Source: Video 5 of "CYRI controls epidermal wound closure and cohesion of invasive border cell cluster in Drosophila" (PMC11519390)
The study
The authors study CYRI, the fly homolog of mammalian proteins that interact with the GTPase Rac1, an activator of the actin machinery. They destroy single cells with a UV laser in the dorsal abdominal epidermis of living pupae, 18 h after puparium formation, and film the wound.

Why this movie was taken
It compares three genotypes side by side. By the labels in the frames: left, cyri mutant (cyriΔ11/Df(ED4457)); middle, the same mutant re-expressing wild-type CYRI; right, the same mutant re-expressing CYRI with two arginines of its Rac-binding module changed to aspartate (R162/163D in the label, R163/164D in the text). The written caption gives left and right the other way round; the labels are followed here. The grey signal is most likely Lifeact-EGFP, an F-actin marker driven in the epidermis by A58-Gal4; this caption does not name it. Asterisks mark the cell to be ablated. Spinning-disk microscopy, one image every 30 s, clock from -00:30 to 59:30 min:sec, ablation at 0. Scale bar 50 µm.

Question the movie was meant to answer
How do the cells around a single-cell wound behave in the cyri mutant, and does re-expressing either form of CYRI change this?

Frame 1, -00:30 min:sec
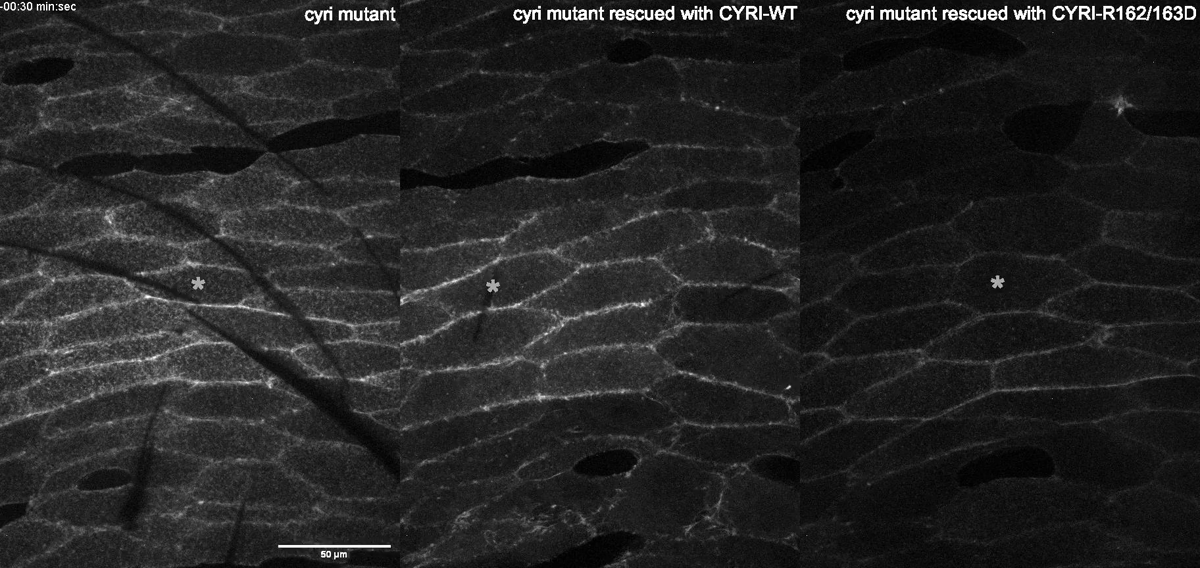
The dorsal abdominal epidermis here is a single sheet of large, flat larval epidermal cells joined edge to edge, and in all three genotypes it is still intact 30 s before ablation. F-actin, probably reported by Lifeact-EGFP, is concentrated along the cell-cell borders, where cortical actin supports the junctions. The marked cells are enclosed by neighbours, with no gap or obvious wound-directed protrusion. The elongated, smooth-edged dark profiles are probably cells that do not express the reporter, since neighbouring borders remain continuous around them.

In other work, cells facing such a wound activate Rac1, which recruits the WAVE complex and Arp2/3 to build branched actin. The resulting lamellipodia crawl over the gap, often alongside contractile actin at the wound edge. Mammalian CYRI binds active Rac1 and restrains its signal to WAVE, helping protrusions turn over.

Killing one cell will force its neighbours to protrude. Comparing the mutant with the wild-type rescue tests what CYRI contributes, while the arginine-to-aspartate form tests whether this needs Rac binding. Mutant cells already show a stronger, grainier signal across their cell bodies than the rescued cells, but differences in reporter level or focal plane could explain this, so it is not yet evidence of excess actin assembly.

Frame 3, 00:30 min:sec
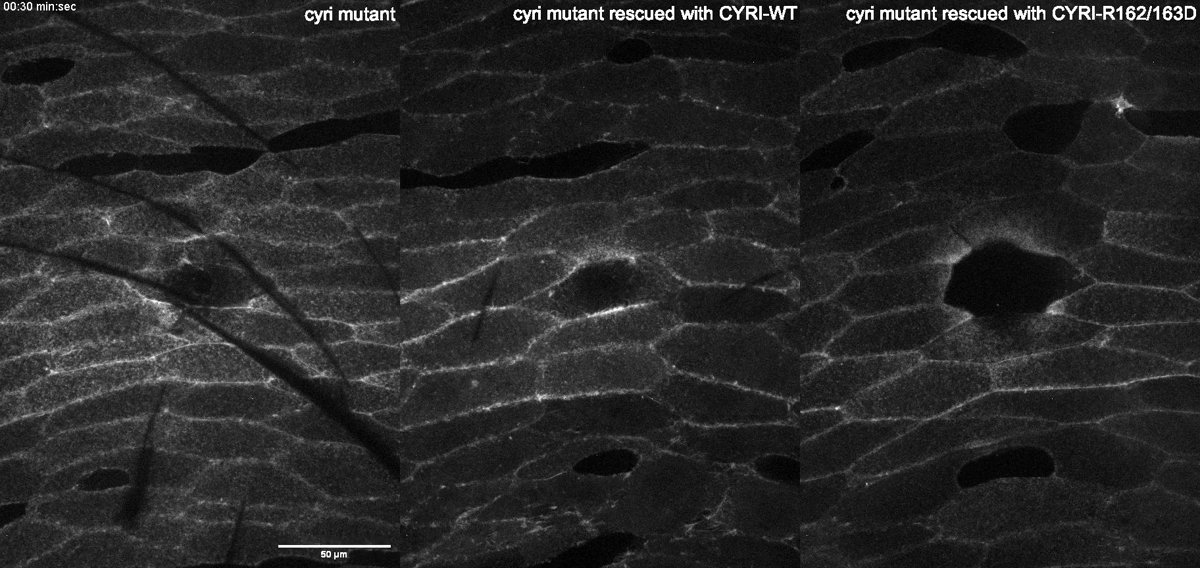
The laser has killed one cell in each sheet, and within 30 s its neighbours are already assembling F-actin beside the wound. The targets first dim, with a small dark spot where the laser struck. By 00:30 the arginine-mutant rescue's target is black throughout, probably because its membrane ruptured and soluble reporter escaped. The other two targets keep some signal, more likely reflecting how completely each cell was destroyed than genotype. In the wild-type rescue, the ablated cell is not the asterisked one but lies beside it.

Around the arginine-mutant wound, neighbours show a diffuse actin-rich band and bright corners where their junctions meet the gap. The upper edge also bows outward, suggesting released tension; in other work on this wound model, the opening widens for about 90 s before protrusions form (PMC9076686). Signal also rises beside the other wounds. A damage-triggered calcium rise probably drives this early response, since a calcium wave crosses several cell rows within 20 s in that work, but no lamellipodium clearly crosses the gaps yet. The arginine-mutant panel brightened everywhere, so band strength cannot be compared between genotypes.

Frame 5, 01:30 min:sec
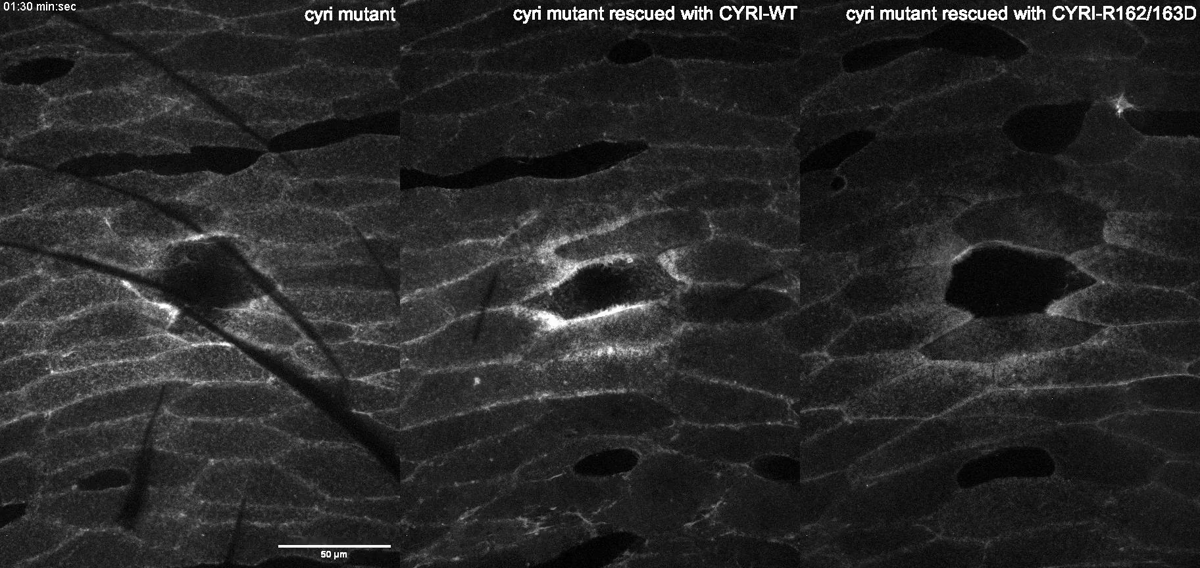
The neighbours of each wound are now polarising their actin, and the response is also spreading outward through the sheet. In the wild-type rescue, F-actin builds steadily along both long edges of the dead cell. It is strongest where cells meet at the gap, and one neighbour's tip swells into a bright, fan-shaped wedge, possibly an early lamellipodium. The far borders of the adjacent cells brighten too.

In the arginine-mutant rescue, the diffuse band begins to leave the cells above and below the wound, which dim relative to their neighbours except for a thin actin line at the gap, while the next cells out brighten. This looks like an outward-moving actin wave, far slower than the calcium wave known from other work and perhaps triggered by it.

In the mutant, the dark area spreads well beyond the target's original outline, into the ends of the cells above it, where a remnant of their shared junction remains. Either those cells were hurt too or their actin is clearing locally, so this wound may be larger than one cell. F-actin collects in patches along its edge. No gap has narrowed, so closure cannot yet be compared between genotypes.

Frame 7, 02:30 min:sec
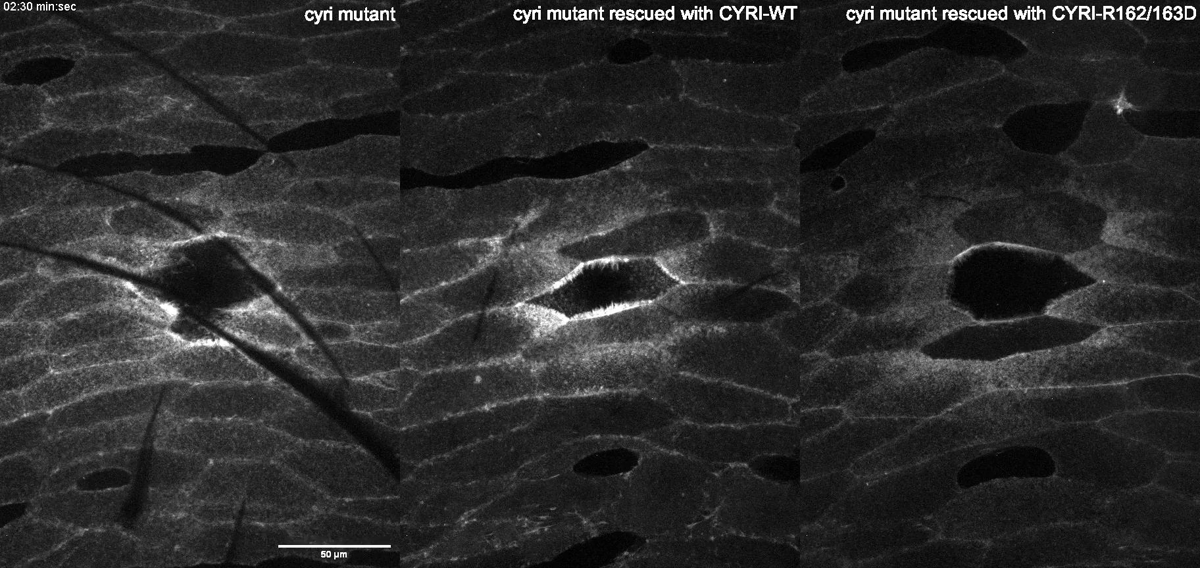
The neighbours in the wild-type rescue have switched from a broad cortical response to building a protrusive edge. The diffuse actin beside the dead cell has condensed into a sharp, nearly continuous rim with fine teeth pointing into the gap, and the wedge at one tip has spread along it. This suggests branched-actin lamellipodia with small spikes, probably Rac1-driven; a contractile cable alone would give a smoother line. The protrusions have only begun to encroach on the gap.

In the mutant, the dead cell keeps darkening and actin stays strongest in separate patches, including a toothed edge bordering a small darkened pocket beside the main wound, though overlying bristles hide part of the margin.

The arginine-mutant wound has only a thin actin rim and has hardly narrowed. The diffuse actin now peaks about 15-20 µm from the wound in both rescues, supporting the wave reading, but in the mutant it stays within about 10 µm. The neighbour below the arginine-mutant wound has darkened strongly, through actin loss or perhaps damage-related reporter leakage. One wound per genotype cannot yet tie these differences to CYRI.

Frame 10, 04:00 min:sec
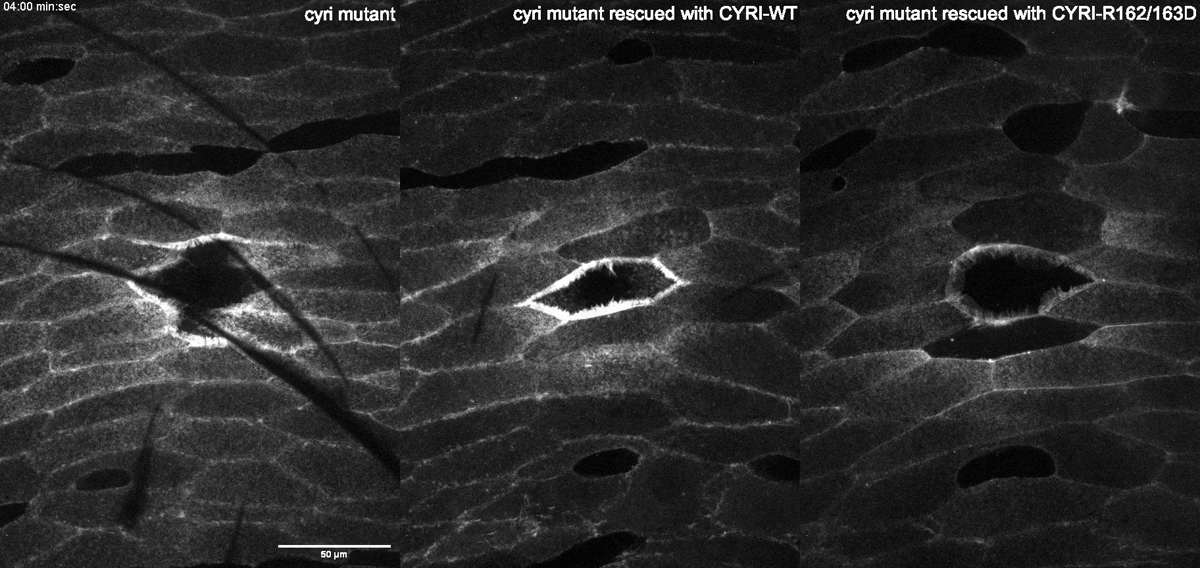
Neighbours are now building toothed, protrusive actin edges in all three genotypes, and both rescues have begun to close. In the wild-type rescue, the rim becomes thick, bright and continuous, with spikes reaching into the gap, while the diffuse actin nearest the wound fades; actin assembly has probably concentrated at the wound edge. The rim-bounded gap loses roughly 15% of its area.

The arginine-mutant rescue builds its teeth about a minute later but advances faster: its thin rim broadens into a fuzzy, finely toothed band that covers about 30% of the open gap within 90 s, consistent with lamellipodia. The band also lines the gap beside the darkened lower neighbour, so that cell may still be assembling actin, which weakens the leakage idea.

In the mutant, toothed actin spreads along cell borders on both sides of the gap and around the cell below and to one side. Flanking cells may be damaged too, prompting their neighbours to protrude, or edge activity may be poorly confined without CYRI. Diffuse actin remains bright close to this wound instead of moving away. The possible extra damage complicates comparison, and the mutant gap has not yet narrowed.

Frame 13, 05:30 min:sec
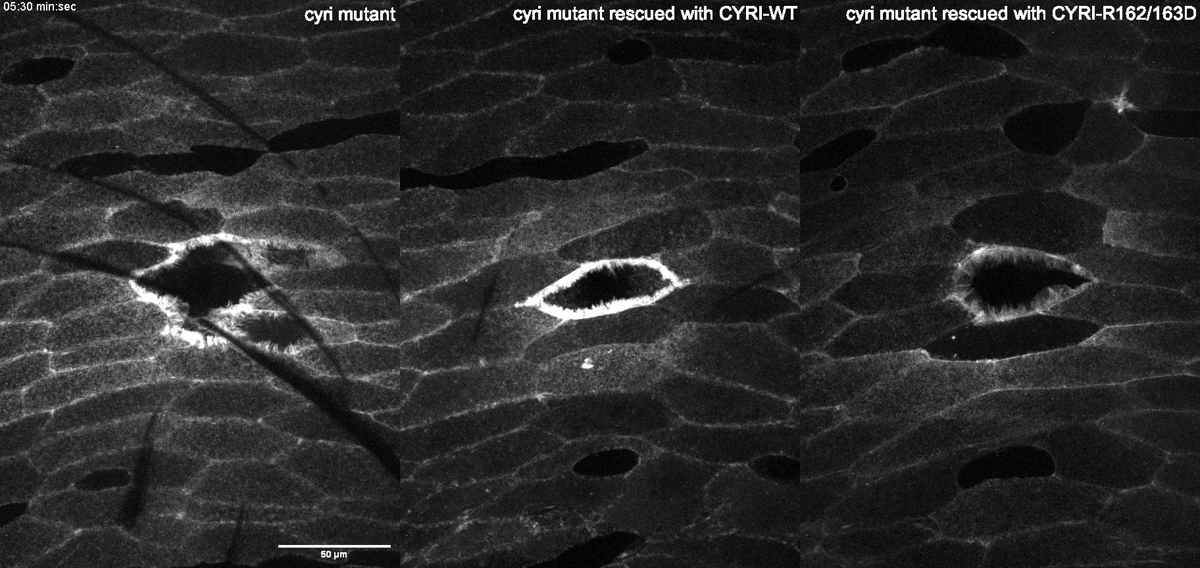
The neighbours are now pushing their actin fronts into the gaps in all three sheets. In the wild-type rescue, the rim thickens into an almost unbroken ring whose teeth advance inward, so the rim-bounded gap shrinks modestly. In the arginine-mutant rescue, the toothed band widens, especially at the blunt end and along both long sides, and covers about a third of what was still open; actin is fainter there, but display levels differ.

In the mutant, actin thickens along the wound edge into coarse teeth and the gap begins to narrow, losing about a tenth of its area, much as in the wild-type rescue. The flanking cell below and to one side loses its central signal and becomes a second dark pocket ringed by teeth, with streaky actin between it and the wound. Another flanking cell, above and to one side, is starting to darken in a patch. These cells may be damaged and treated as further wounds, or they may be losing interior actin as the first-row cells of the two rescues did minutes earlier; without a membrane or viability marker the two look alike.

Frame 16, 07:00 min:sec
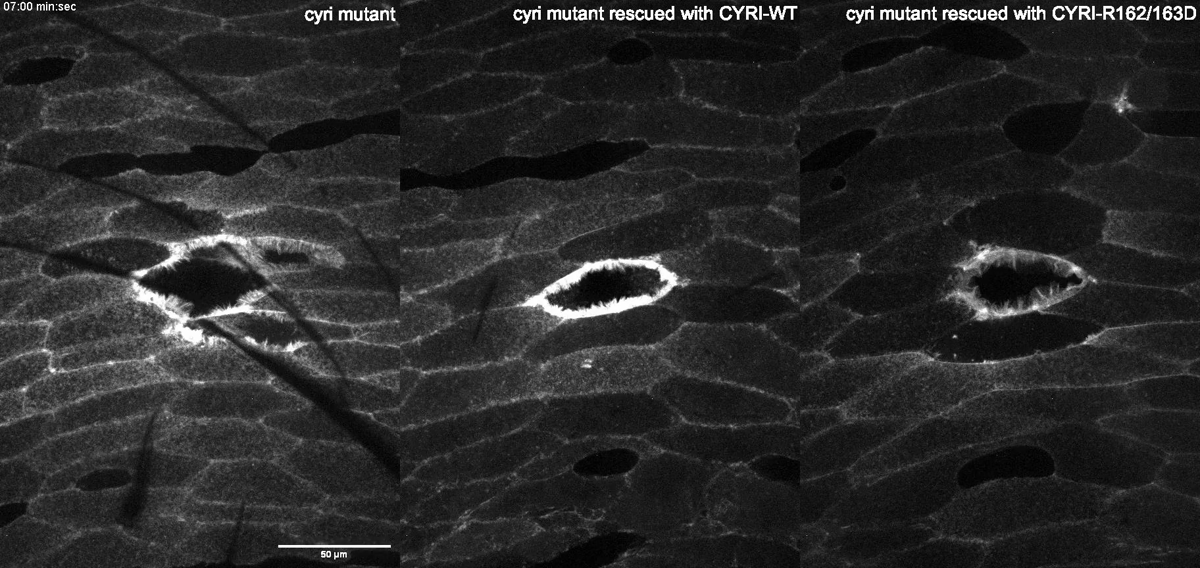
The neighbours now keep extending their protrusions rather than simply accumulating actin. Around the arginine-mutant wound, the fuzzy band resolves into longer, coarser teeth that reach inward from both long sides and the blunt end, leaving a smaller gap. Branched lamellipodia are probably carrying stiffer actin bundles. In the wild-type rescue, the neighbours hold a compact ring and narrow the gap only slightly, while diffuse actin in nearby cells fades further, suggesting assembly stays focused at the edge.

In the mutant, the main gap loses another tenth or so of its area as teeth lengthen along its lower side and a streaky front advances from the flanking cell above, so it is closing at least as fast as the wild-type rescue. That upper flanking cell has comb-like actin along its far border, enclosing a narrow dark slot. A smooth, thin actin line sharpens between the main wound and the lower pocket, perhaps a junction under tension, and suggests the lower pocket is a bounded cell rather than open wound. Multiple actin combs around one gap still fit collateral damage, poor confinement without CYRI, or delayed clearing of actin from the flanking cells.

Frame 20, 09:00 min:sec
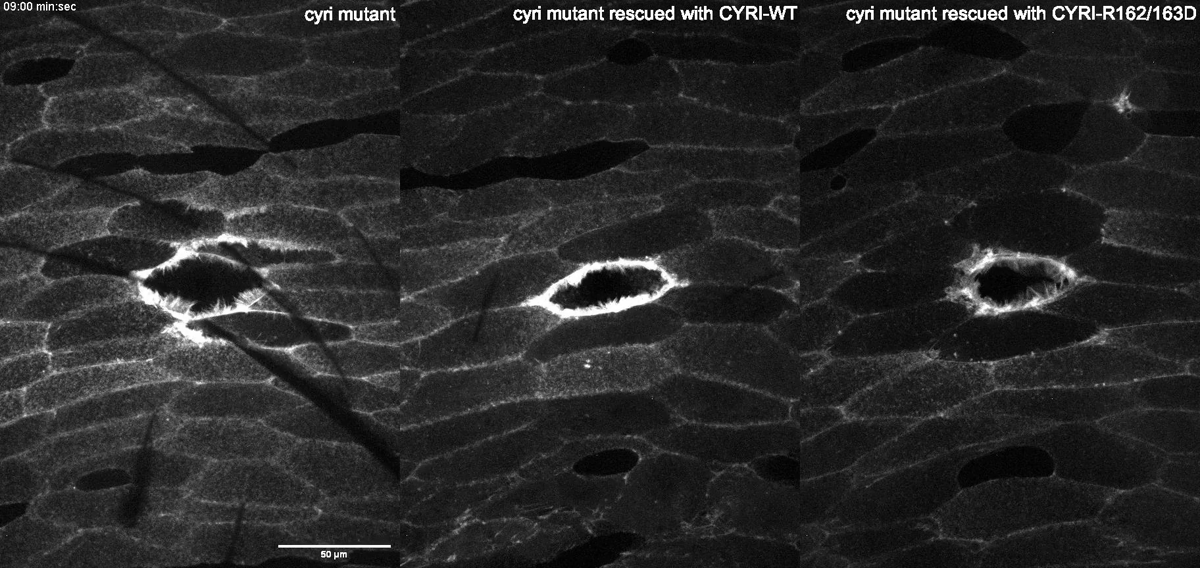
The mutant's neighbours are clearing actin from their cell bodies while keeping it at the wound edge. The lower flanking cell loses its ring of teeth and becomes evenly grey inside smooth borders. The upper one loses the wound-side half of its comb, leaving teeth on its far border and a sharp, thin line against the gap. The next cell out shows a faint toothed border.

These flanking cells are therefore probably alive, and the pockets look like a clearance of interior actin, as in the arginine-mutant rescue but several minutes later and coarser. Slow actin turnover without CYRI could explain this, though mild damage could too.

At the mutant gap, teeth lengthen along the lower edge and closure continues gradually. In the arginine-mutant rescue, long protrusions fill one pointed end, shrinking the gap most clearly, while the wild-type rescue's compact ring advances only a little. Faster closure with the arginine mutant does not by itself show normal CYRI function.

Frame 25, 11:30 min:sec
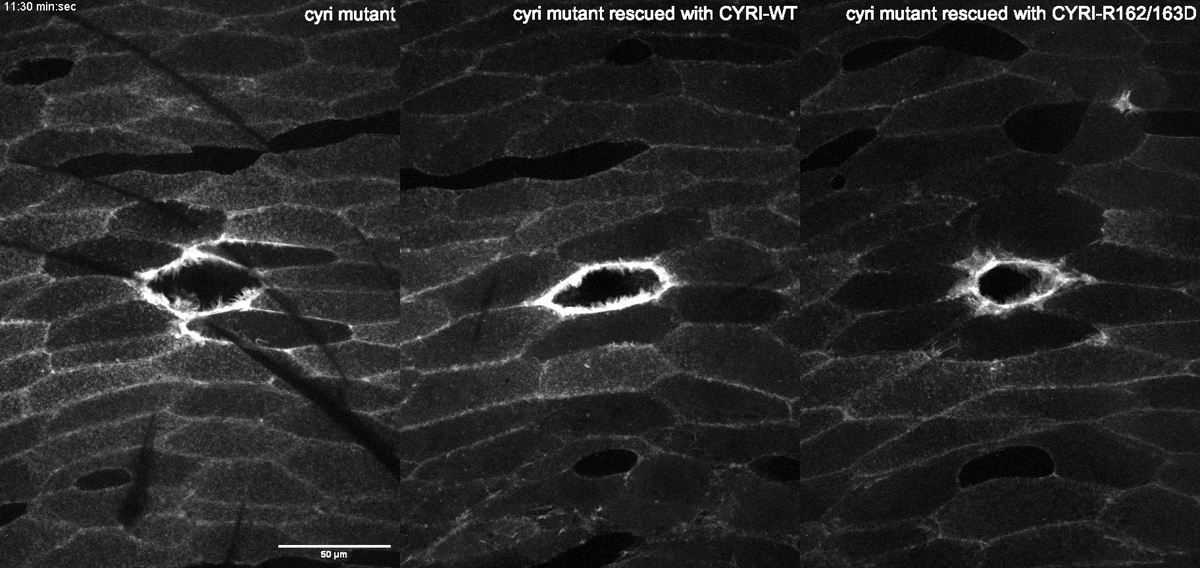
The arginine-mutant rescue's neighbours have moved from extending separate teeth to drawing in a more coherent margin. Protrusions fill the remaining pointed end, so the elongated gap becomes smaller and rounder. Actin also forms rays running outward from the rim where neighbouring cells meet, suggesting that junctions are being pulled inward. Actomyosin contraction is probably joining lamellipodial crawling, the sequence known from other work on this wound model (PMC9076686), though myosin is not imaged here and crawling alone could produce some of this pull. Spiky actin also grows at the far corners of the dark cell below, so protrusion has begun away from the wound.

In the mutant, the upper flanking cell loses most of the teeth left on its far border, leaving a dark cell body bounded by smooth, bright lines. The next cell out also loses much of its fainter teeth, supporting actin clearance rather than a second wound. At the main gap, a broad, fan-like protrusion spreads from the lower edge beside coarse teeth, and the open area falls by roughly 30%.

The wild-type rescue keeps its compact toothed ring and narrows only slightly. It is now the slowest of the three, although single wounds of different sizes and shapes cannot rank the genotypes.

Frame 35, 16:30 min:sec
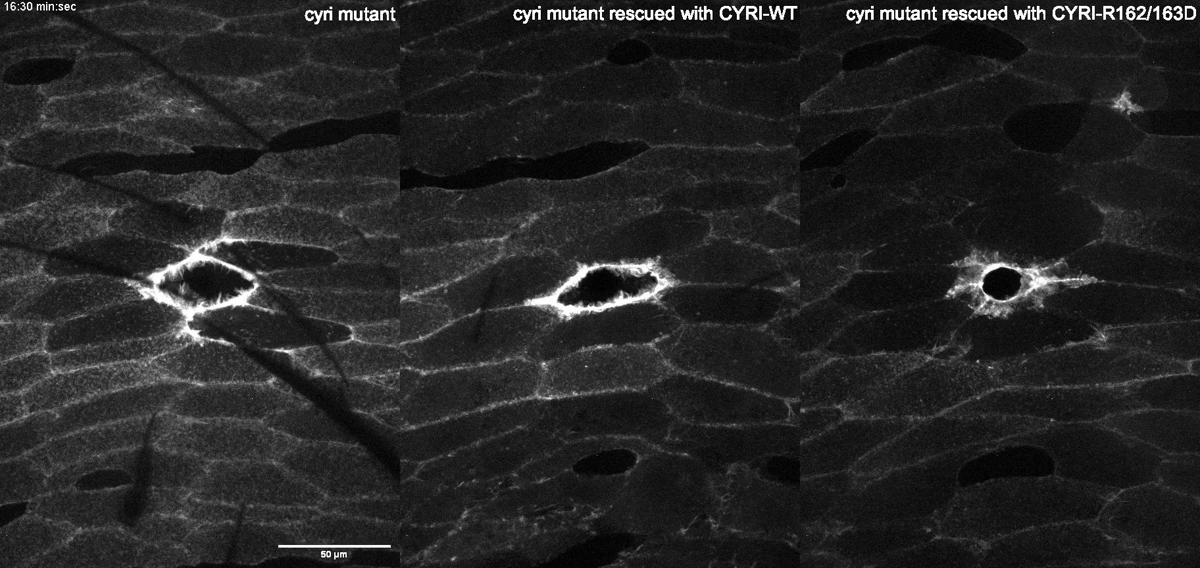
The arginine-mutant rescue's neighbours have drawn their gap into a small, nearly circular hole about 14 µm across with a smooth actin rim, which is the shape expected when tension evens out along a continuous edge. Behind it, a ragged actin mesh with outward rays marks ground already covered and junctions probably drawn toward the hole. This strengthens the case for actomyosin contraction joining crawling, though myosin remains unseen. At the far corners of the dark cell below, spiky actin fans spread over the cell body, probably protrusions from its own outer edge or from second-row cells.

The wild-type rescue's neighbours advance unevenly, so the gap shrinks moderately but stays elongated and jagged. Actin tufts now extend outward from one end of its rim, perhaps the start of the same reorganisation.

In the mutant, the gap stays diamond-shaped, but both pointed ends are drawn in and the open area falls by more than a third in five minutes. The broad fan spreads and dims while teeth along the other edges change shape, so these edges are producing net advance, faster here than in the wild-type rescue. The flanking cells stay intact and dark within smooth borders, again arguing against second wounds.

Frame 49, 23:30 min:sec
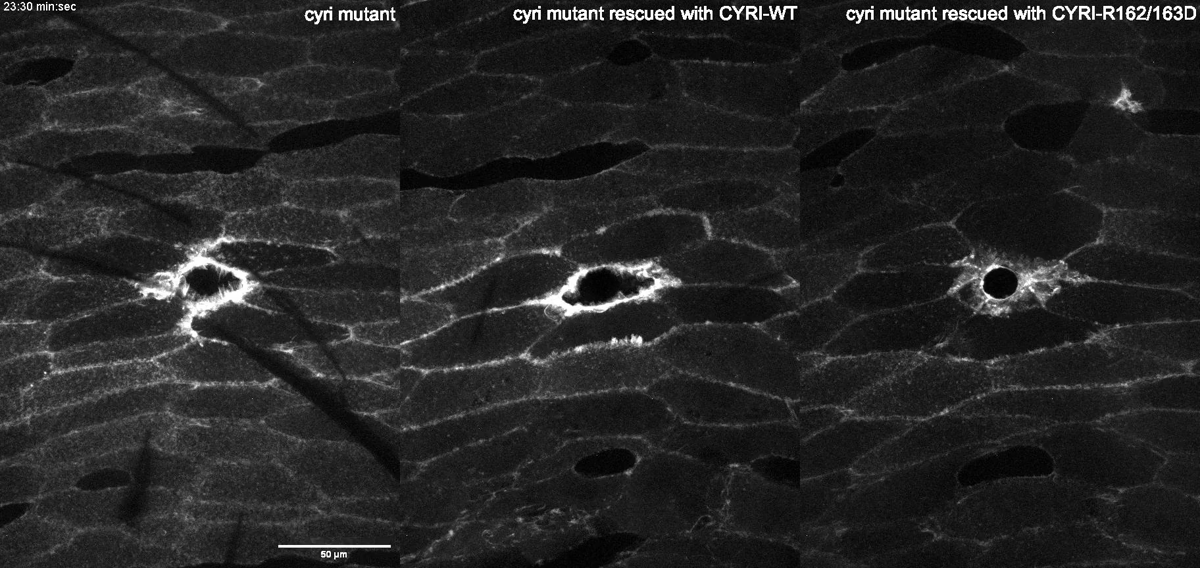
The mutant's neighbours go on closing steadily, halving the open area in seven minutes. Their protrusions fill the gap's pointed end nearest the thickest teeth, leaving a ragged actin mesh behind the edge, and the diamond becomes a smaller, rounder oval still lined with long teeth. The arginine-mutant rescue made a similar transition to a rounded hole with a ragged mesh several minutes earlier. Tension along the rim probably now helps, though myosin remains unseen.

In the arginine-mutant rescue, closure has almost stalled: the round hole shrinks only slightly and its rim dims, perhaps because contraction is weakening or something is resisting it.

The wild-type rescue's neighbours round off most of their gap but leave a narrow lobe at one end. A thin actin-coated loop forms just behind one end of the rim, perhaps a ruffle folding back. Actin also strengthens along their far borders, including a growing bright comb on the lower neighbour, perhaps where junctions bear more load. Actin combs away from the wound are therefore not unique to the mutant, which weakens the earlier idea of poor confinement without CYRI.

